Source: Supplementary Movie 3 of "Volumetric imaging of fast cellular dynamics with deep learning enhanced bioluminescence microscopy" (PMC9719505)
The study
The authors build a low-light microscope for luciferase-based (bioluminescent) labels, which need a chemical co-factor but no excitation light, and combine it with neural networks that denoise images and reconstruct volumes. They apply it to cultured cells, zebrafish embryos, mouse stem cells and the nematode Caenorhabditis elegans.

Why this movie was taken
It is the test of single-exposure volumetric imaging in a freely moving C. elegans. The animal carries a bioluminescent calcium indicator in its body wall muscles (shown in grey; brighter when calcium rises). The exact strain and stage are not stated for this movie. Each time point was recorded as one 2D light-field image through a microlens array, typically with 200-500 ms exposure, then denoised and computationally reconstructed into a stack of 31 planes 1.5 µm apart. The frames are a single panel; whether they show one plane or a projection is not stated. The printed clock is in milliseconds, from 1500 to 10000 ms in the usable frames. Scale bar 100 µm.

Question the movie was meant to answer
How is the muscle calcium signal distributed along and across the body as the animal moves, and does it change with body posture?

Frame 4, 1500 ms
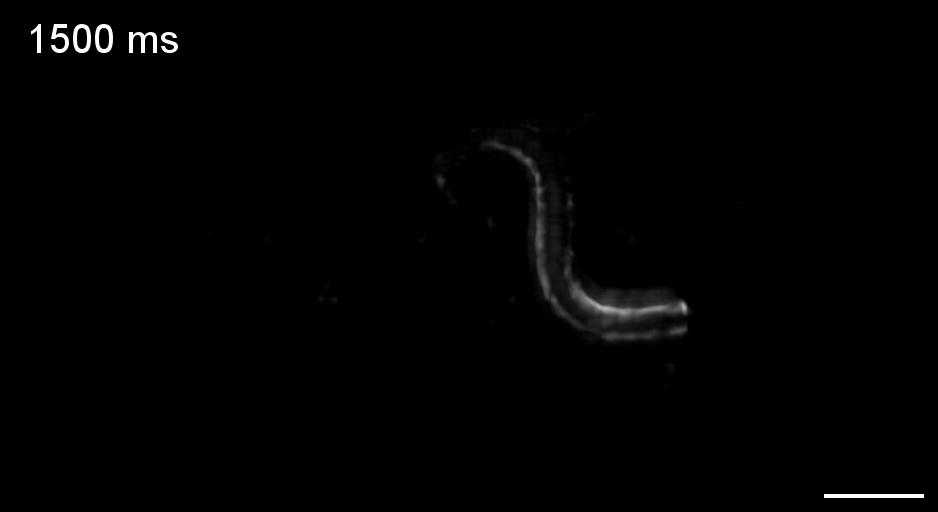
A *C. elegans* body bends by contracting longitudinal muscle on one side while the other side relaxes. Its 95 body wall muscle cells form four strips under the cuticle, two dorsal and two ventral. From other work, cholinergic motor neurons depolarise the muscle, and calcium enters through voltage-gated channels to drive contraction, while GABAergic neurons relax the opposite side. Since a crawling worm lies on its side, dorsal and ventral muscle appear as the two edges of the body. The movie tests whether calcium follows this alternation, using a luciferase reporter that needs no excitation light.

Over the preceding 1.5 s the animal opened a deep C, whose outer strip was the brighter one, into an S. The reporter is now strongest on the inside of both bends. In the lower bend the inner muscle strip is two to four times as bright as the outer one; past the straighter mid-body, the stronger strip is on the opposite side, lining the inside of the upper bend. That is the pattern expected if calcium-loaded muscle is holding each curve. Shortened muscle also packs more reporter into less length, so one posture cannot prove higher calcium. The faint patch beyond the upper bend is probably the other end of the body. Nothing here separates head from tail, and the abrupt cut at the lower end probably marks the imaged field's limit.

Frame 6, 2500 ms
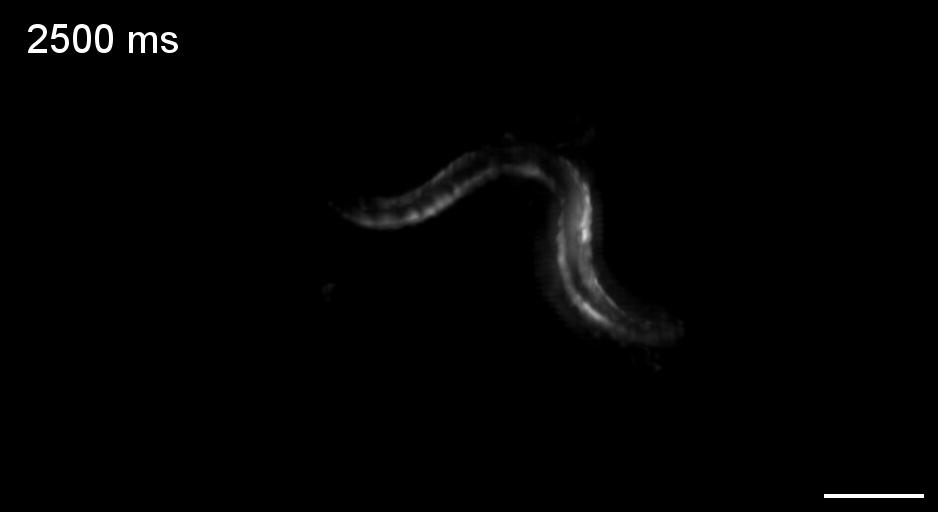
The worm has straightened its curled end and reached it outward, so the upper bend now opens into a shallow wave. This tapered end was already extended by 2000 ms, when the strip inside the lower bend still led its opposite by nearly two to one at the bend's apex.

By 2500 ms that match with posture has weakened. The strongest reporter on that strip now lies nearer the mid-body, where the curve reverses, while the outer strip outshines the inner one by about 1.6 to one just beyond the lower bend's apex. Activity on the opposing side may be rising before the bend flips: one study found muscle activation peaking about an eighth of a cycle ahead of curvature [PMC4277086], although another found the two coinciding in crawling [PMC11343145]. Rolling or movement during the exposure could also redistribute the signal. The bright patch may be the same active muscle carried along as the body slides, rather than calcium passing from cell to cell.

The inside of the upper bend still has the stronger strip. That same strip stays the brighter one past the next reversal, on the outside of the shallow front curve, so the earlier pattern holds only in part. The lower end still fades out close to the earlier cut, consistent with a field limit.

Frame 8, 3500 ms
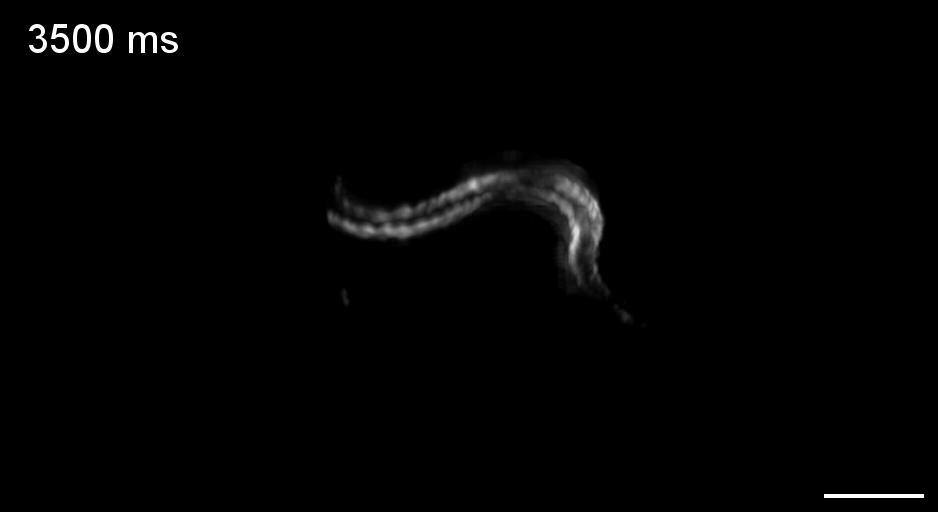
The worm is crawling with its extended, tapered end in front, its body sliding through the upper bend while that bend stays nearly in place. The leading muscle strips stop abruptly, probably because the front has left the imaged field. The trailing end, cut off by the other side of the field at 1500 ms, has been drawn in toward the bend, and its faint, thin tip suggests the tail, making this probably forward crawling.

The bright muscle on the outside of the former lower bend has been carried up to the inside of the upper bend. If these are the same cells, they brightened before their side became concave, supporting a calcium lead over curvature. The bright muscle from the inside of that lower bend has also been carried along and now lies on the outside of the upper bend, where it nearly equals its partner. That half fits a signal outlasting its curve, through slow calcium decay or reporter lag, so this interval does not settle the timing.

Toward the front, the previously dim strip gains on its partner, mostly in the last 500 ms. It rises from about a third to half its partner's brightness inside the shallow front curve and overtakes it farther back, where the curve reverses. Calcium may be building there; rolling or changed focus could contribute, since both strips brighten.

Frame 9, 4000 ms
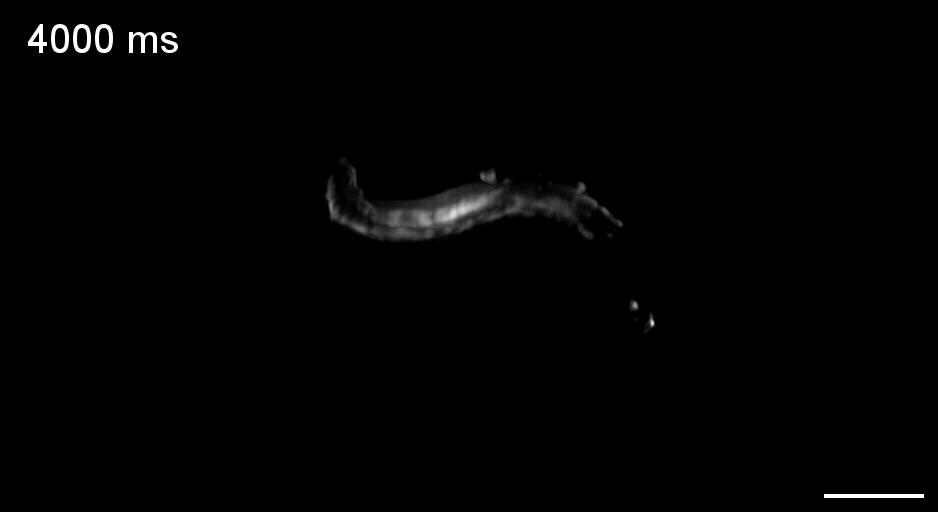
The worm appears to deepen its leading curve: the front now turns sharply toward the side that was already concave, where only a faint upturned piece showed at 3500 ms. This turn runs along the edge of the imaged field, so the front may continue beyond it and the sharpness may be exaggerated.

Behind this turn, the muscle strip on the inside of the curve now clearly outshines its partner, strongest toward mid-body where the curve reverses. The partner dims, so the near balance at 3500 ms has tipped toward the concave side, as expected if calcium-loaded muscle is shortening there while the opposite muscle relaxes. The inner strip also looks broader, so some rolling could contribute.

In the trailing bend, the bright inner strip has faded or vanished. Calcium may have fallen, but isolated specks near the old tail position suggest that the tail may still be there, partly lost to defocus or reconstruction. The loss therefore cannot be taken as the tail advancing.

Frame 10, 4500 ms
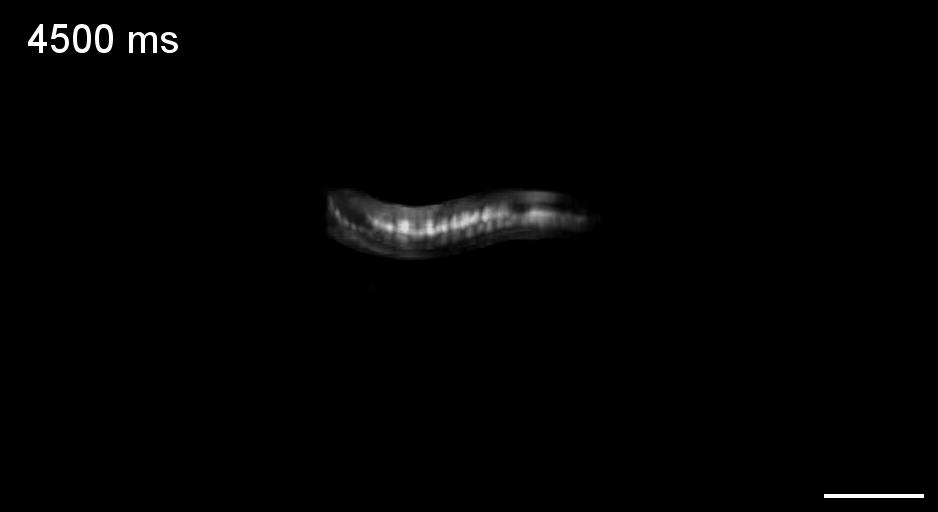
The worm has probably rolled partly about its long axis as it crawls, bringing one muscle quadrant toward the viewer. The strongest reporter now runs along the middle of the body, with dim bands along both edges, instead of two strips separated by a dark line. A roll of roughly an eighth of a turn would do this, and would also widen the span of visible muscle, which has grown from about 40 to 51 µm; a change in depth or reconstruction could do the same. The regular beading is about as likely to come from the reconstruction as from muscle cells, so I would not read it as separate calcium events.

The front bend stays concave on the same side but its inner edge is only moderately bright, so dorsal-versus-ventral calcium cannot be judged here. In the trailing part, the brighter band still favours the inside of a shallow curve.

The front ends in a straight cut at the field limit, which makes the sharp turn at 4000 ms doubtful. The tail specks have vanished and the rear fades out, leaving the tail's position unknown.

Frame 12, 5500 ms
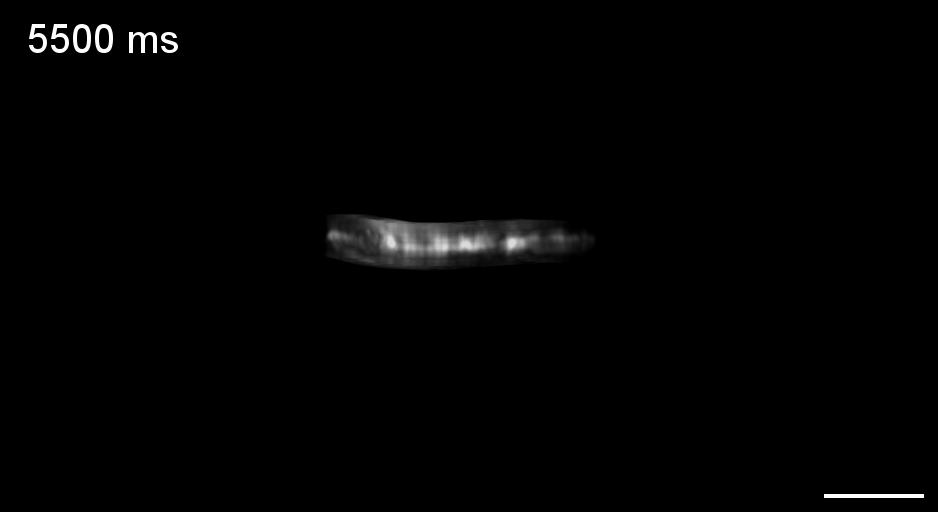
The worm has largely straightened, as expected when dorsal and ventral muscle tension become more equal. The mid-body and rear flatten, leaving a shallow front bend. The bright patches moved roughly 15 µm forward up to 5000 ms but then stay in nearly the same places lengthwise to 5500 ms while the body shifts about 10 µm sideways, so forward crawling has probably slowed or paused.

The reporter still runs mainly along the midline, which fits the partial roll persisting. It has changed from a fine beaded line into a few broad patches separated by dimmer gaps. Their persistence makes single-frame noise unlikely, so they may be muscle cells or groups with different calcium levels, although uneven depth or reconstruction could also produce them. The loss of fine beading weakens any claim that each bead was a calcium event.

The flank lining the remaining bend is about 1.8 times as bright as the opposite one, but it was just as far ahead at 4500 ms when the bend was deeper. The bias therefore does not track curvature here and may come from the roll. Strong signal in a nearly straight body shows that brightness alone does not predict curvature; the dorsal–ventral difference matters, and this view poorly separates those sides.

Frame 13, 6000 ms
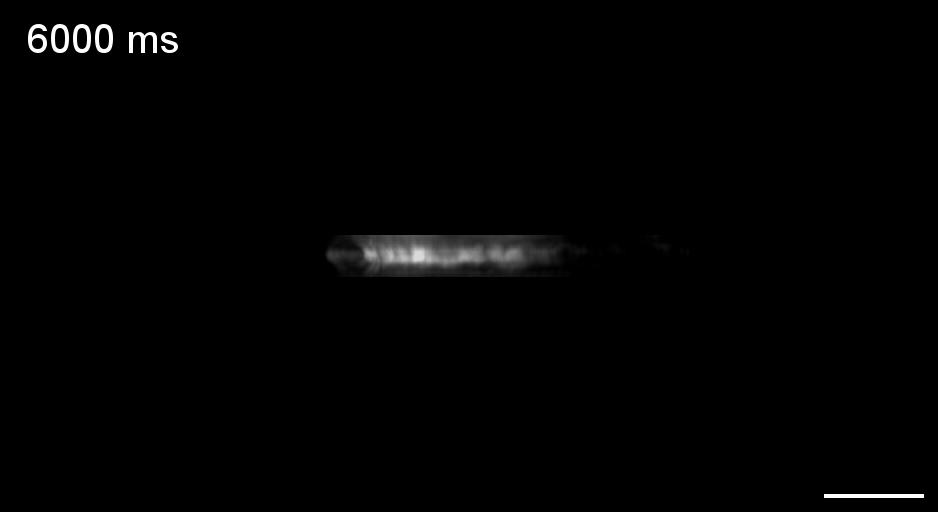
The worm has lost its last shallow bend and lies straight, so dorsal and ventral muscle pull is probably close to balanced. The body has again shifted sideways by about a third of its width. Any forward slide is small, perhaps 10–15 µm, which fits crawling having slowed. Its ruler-straight, parallel edges are unlikely for living tissue, so the reconstruction or cropping probably exaggerates this posture.

The midline reporter persists but has changed: the rear patches dim by about 40%, while the strongest patch now lies nearer the front. A small slide does not explain the dimming, so muscle calcium may be changing locally, falling toward the rear, though altered depth could do the same. The flank that lined the lost bend remains about 1.8 times as bright as the other. The same bias in a straight body argues that roll or position, rather than bending, sets it.

The front now looks like a rounded tip with a dark interior, but it sits at the suspected field limit and cannot be called the head. Faint specks behind the rear suggest that the body extends beyond the bright muscle.

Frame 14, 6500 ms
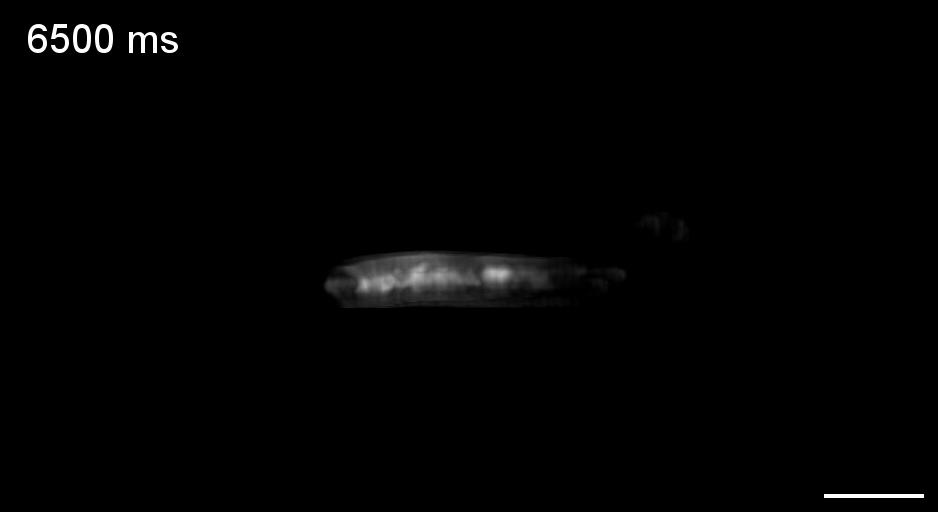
The worm is starting to bend again after lying straight. A shallow arch has formed in the front half, and the midline muscle signal follows it, so this is probably real curvature rather than just a changed outline. The body has also swung sideways by about half its width toward the concave side, with no clear forward progress.

The arch does not show the simple pattern of higher calcium on the concave side: the convex flank is about 1.9 times as bright. This is the same flank that led when it was concave at 5500 ms and when the body was straight, so the bias stayed put while the curve reversed. The partial roll probably sets it by mixing the quadrants, and the flat concave edge may be clipped.

A rear patch has brightened and the front peak of 6000 ms has dimmed, so the two are now about equal. This undercuts my suggestion that calcium was falling toward the rear; these swings could be brief calcium changes or shifts in depth and reconstruction. Faint signal behind the muscle lies off toward the convex side and has moved opposite to the body's swing, perhaps a tail curving the other way, but its connection to the body is not visible.

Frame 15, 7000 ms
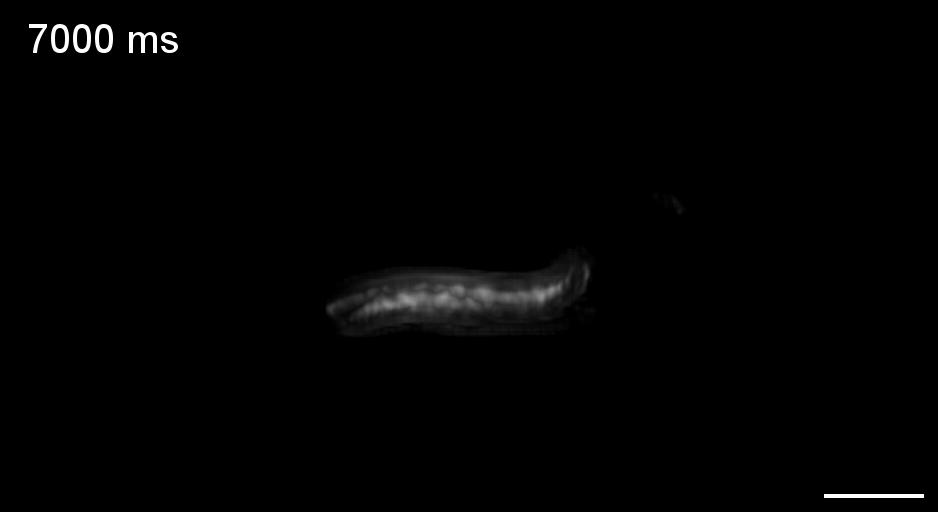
The worm is re-forming its body wave: the shallow front arch persists, and the rear now turns toward the arch's convex side, making a gentle S. Dorsal and ventral muscles are probably again pulling in opposite senses at different points along the body. The rear turn points toward the faint detached signal, strengthening the case that it is the tail, though the gap remains dark. The body again moves sideways without clear forward progress.

In the front half, the muscle signal has split into two strips, probably neighbouring quadrants as the animal rolls slightly or its depth changes. The strip nearer the arch's concave side is brighter, as expected if that muscle is shortening; at the rear, the single midline band cannot settle which side is active.

The broad patches, including the strong rear one, have given way to a more even, beaded line. That rapid switch weakens my suggestion at 5500 ms that the patches were cells with different calcium levels; depth or reconstruction probably contributes substantially.

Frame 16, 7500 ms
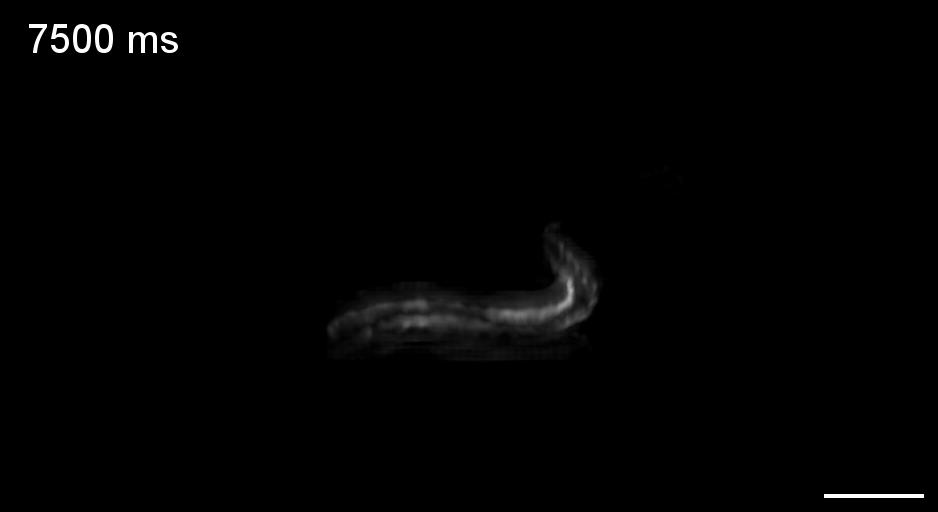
The worm is driving its rear turn into a strong bend, probably by shortening muscle on the concave side. The inner strip there is now the brightest muscle, narrow and continuous around the curve, while the outer strip is dim and broken, at less than half the inner one's brightness. Farther forward, two strips separated by a dark line have replaced most of the midline band, so the animal has probably rolled back and dorsal and ventral sides can be compared again. The stronger strip changes sides where the body curve reverses, modestly favouring the inside of the shallow front arch. This restores the pattern seen at 1500 ms, although compression of the reporter in shortened muscle may add to the brightness.

More of the rear is now visible, through backward movement or better focus. It curls back toward the front and ends about 100 µm or more short of the faint detached signal, which has almost vanished. Nothing visible joins the two, so my 7000 ms argument that this signal was the tail is not strengthened.

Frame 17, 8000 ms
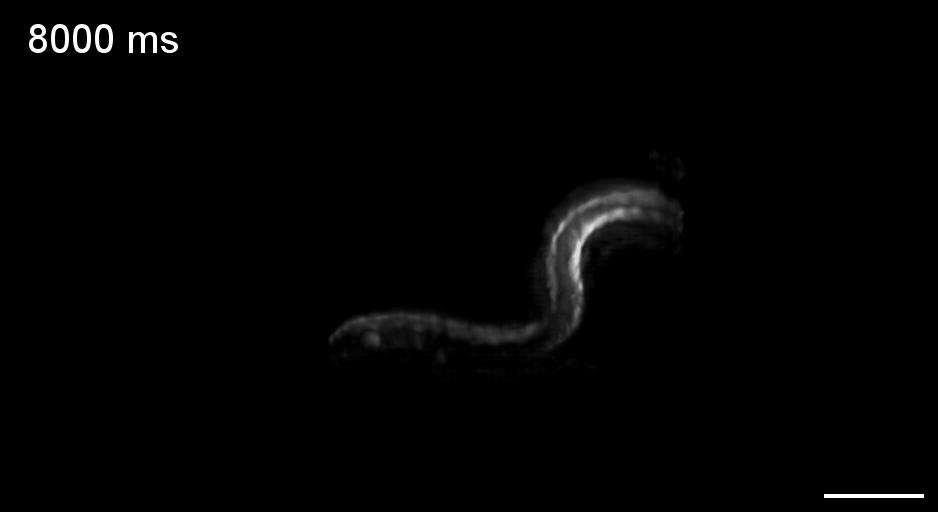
The worm now shows a full S, with a second rear bend curving opposite to the first, so dorsal and ventral muscle are probably dominating in adjacent stretches. The reporter is brightest on the inside of the new bend, about 1.6 to two times the outer strip, on the side opposite the strip that led at 7500 ms. Both strips are resolved there, making this some of the clearest support yet for higher calcium on the concave side, although compression of the reporter may contribute. The older bend fits only loosely: its inner strip has dimmed and fades at the sharpest part. In the shallow front arch the convex strip is now the brighter one, against the rule.

The older bend stays deep and shifts only about 35 µm while more than 100 µm of extra body appears behind it. The worm may be backing along its own track, but some of this length was probably present and not reconstructed at 7500 ms. The front cannot decide between these, because it still ends at the field limit. The new end reaches close to the faint detached signal, which lies just beyond its outer flank. The rear also stops at a field limit, so it is not convincingly a tail tip.

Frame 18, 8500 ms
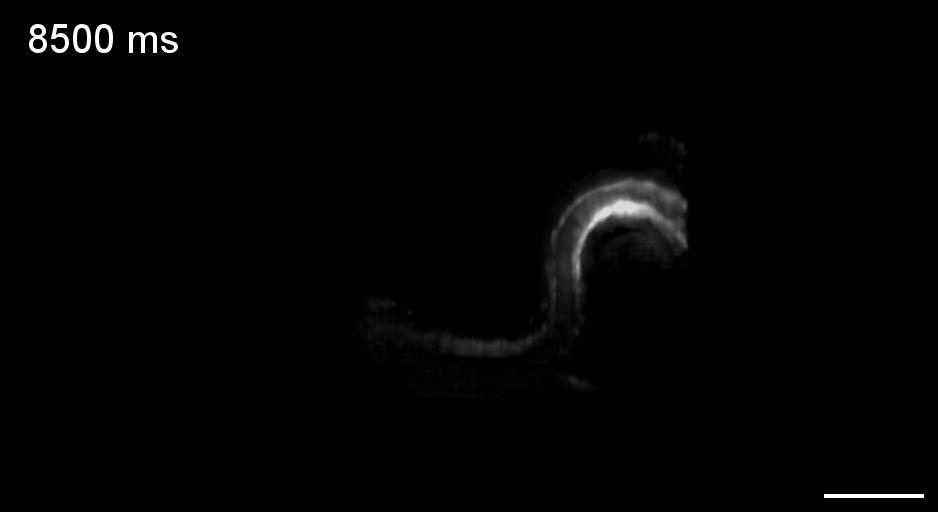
The worm is tightening its rear bend, probably by contracting muscle on the concave side more strongly. The inner strip there has brightened and broadened into the strongest signal, over 2.5 times the outer strip at the apex, while the outer strip is thin and dim along the flank. Compression of the reporter would add to the contrast, but this is the clearest match yet between calcium and posture.

The peak has moved from near the body's reversal point to the bend's apex, roughly 50–70 µm rearward. Both bends stay nearly in place and the visible front pulls back from the field limit by at least 30 µm, so the worm is probably backing along its track. Sliding could carry active muscle into the apex, but new activation is also possible.

The older bend remains sharp with little signal on either side, through falling calcium or lost focus; a small separate patch now shows beyond its convex side. The rear again ends at a straight cut at the field limit. The faint detached signal keeps shifting in step with the recent frames, about 25 µm this time, and stays outside the rear bend. It could be a further part of the body or a reconstruction ghost that moves with it.

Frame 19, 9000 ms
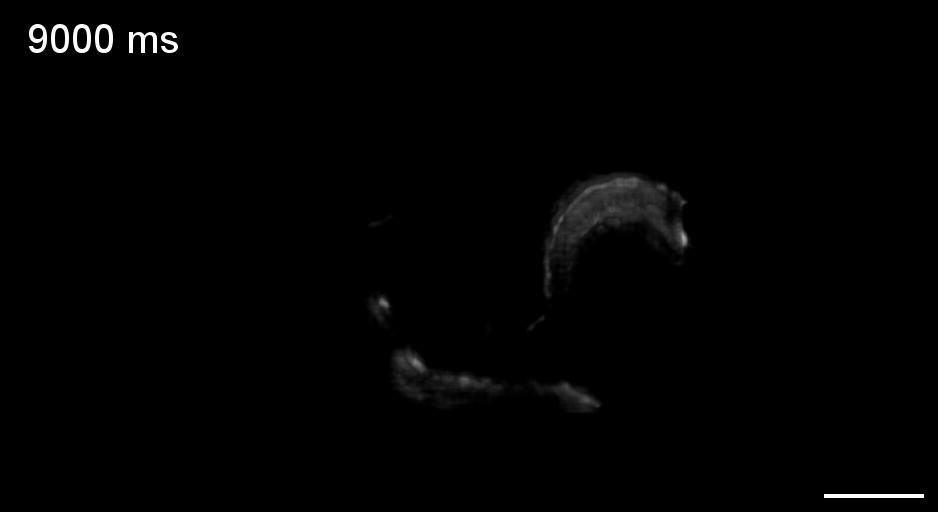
The worm keeps its deep rear bend while the muscle inside it loses most of its signal, so calcium there may have fallen before the curve relaxes. The inner strip, brightest at 8500 ms, drops about fourfold to a diffuse band dimmer than the thin outer strip. Around the bend the outer strip mostly loses far less, so a general loss of light is unlikely, although the broader body suggests that roll or defocus contributes. Posture and calcium therefore appear to part again. The small bright spot at the rear cut might mean that the active muscle has moved rearward, but it sits at the field limit.

In the front half, the earlier band has gone and a patchy one lies about 35 µm toward the older bend's convex side. The small patch first seen beyond that side at 8500 ms has moved only about 14 µm the same way, so a sideways swing alone does not explain the change: the concave strip has probably faded and its opposite become visible. The new band runs toward this patch, which may be convex-side muscle. The separate faint signal near the rear has vanished and stays unexplained. The dark gap in the older bend leaves the connection unresolved.

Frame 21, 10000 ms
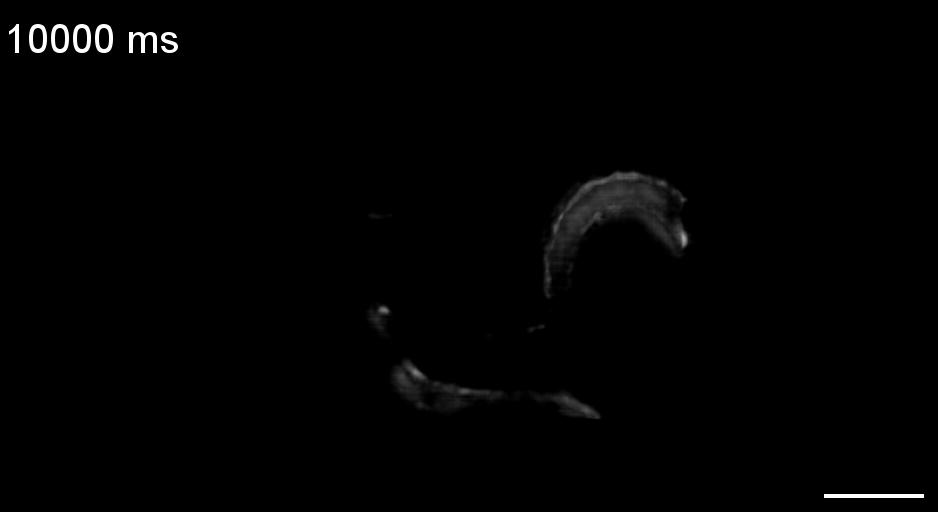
The worm has nearly stopped, holding its deep rear bend for a full second while the muscle inside the curve stays dim. That makes the dimming at 9000 ms more than single-frame flicker. It does not show that a formed bend holds itself without muscle: in other work, inhibiting body wall muscle lets the worm straighten through its own elasticity [PMC8560089], and worms stopped in a fixed posture kept steady muscle calcium [PMC6736843]. Active muscle hidden by depth or roll is therefore a strong alternative to outside resistance or slow relaxation. The bright spot at the rear cut has not moved, but it lies on the field limit, so it cannot show whether activity travelled rearward.

The front half drifts about 10 µm toward the older bend's convex side, most of it in the first half second, so the remaining movement is slow, local and slowing. At the front turn, two strips are now clearer, with the concave-side strip about 1.6 times brighter, again matching posture there. The older bend's dark gap persists, leaving the body's continuity unresolved. Overall, calcium favours the concave side in some bends, but posture alone does not predict it.

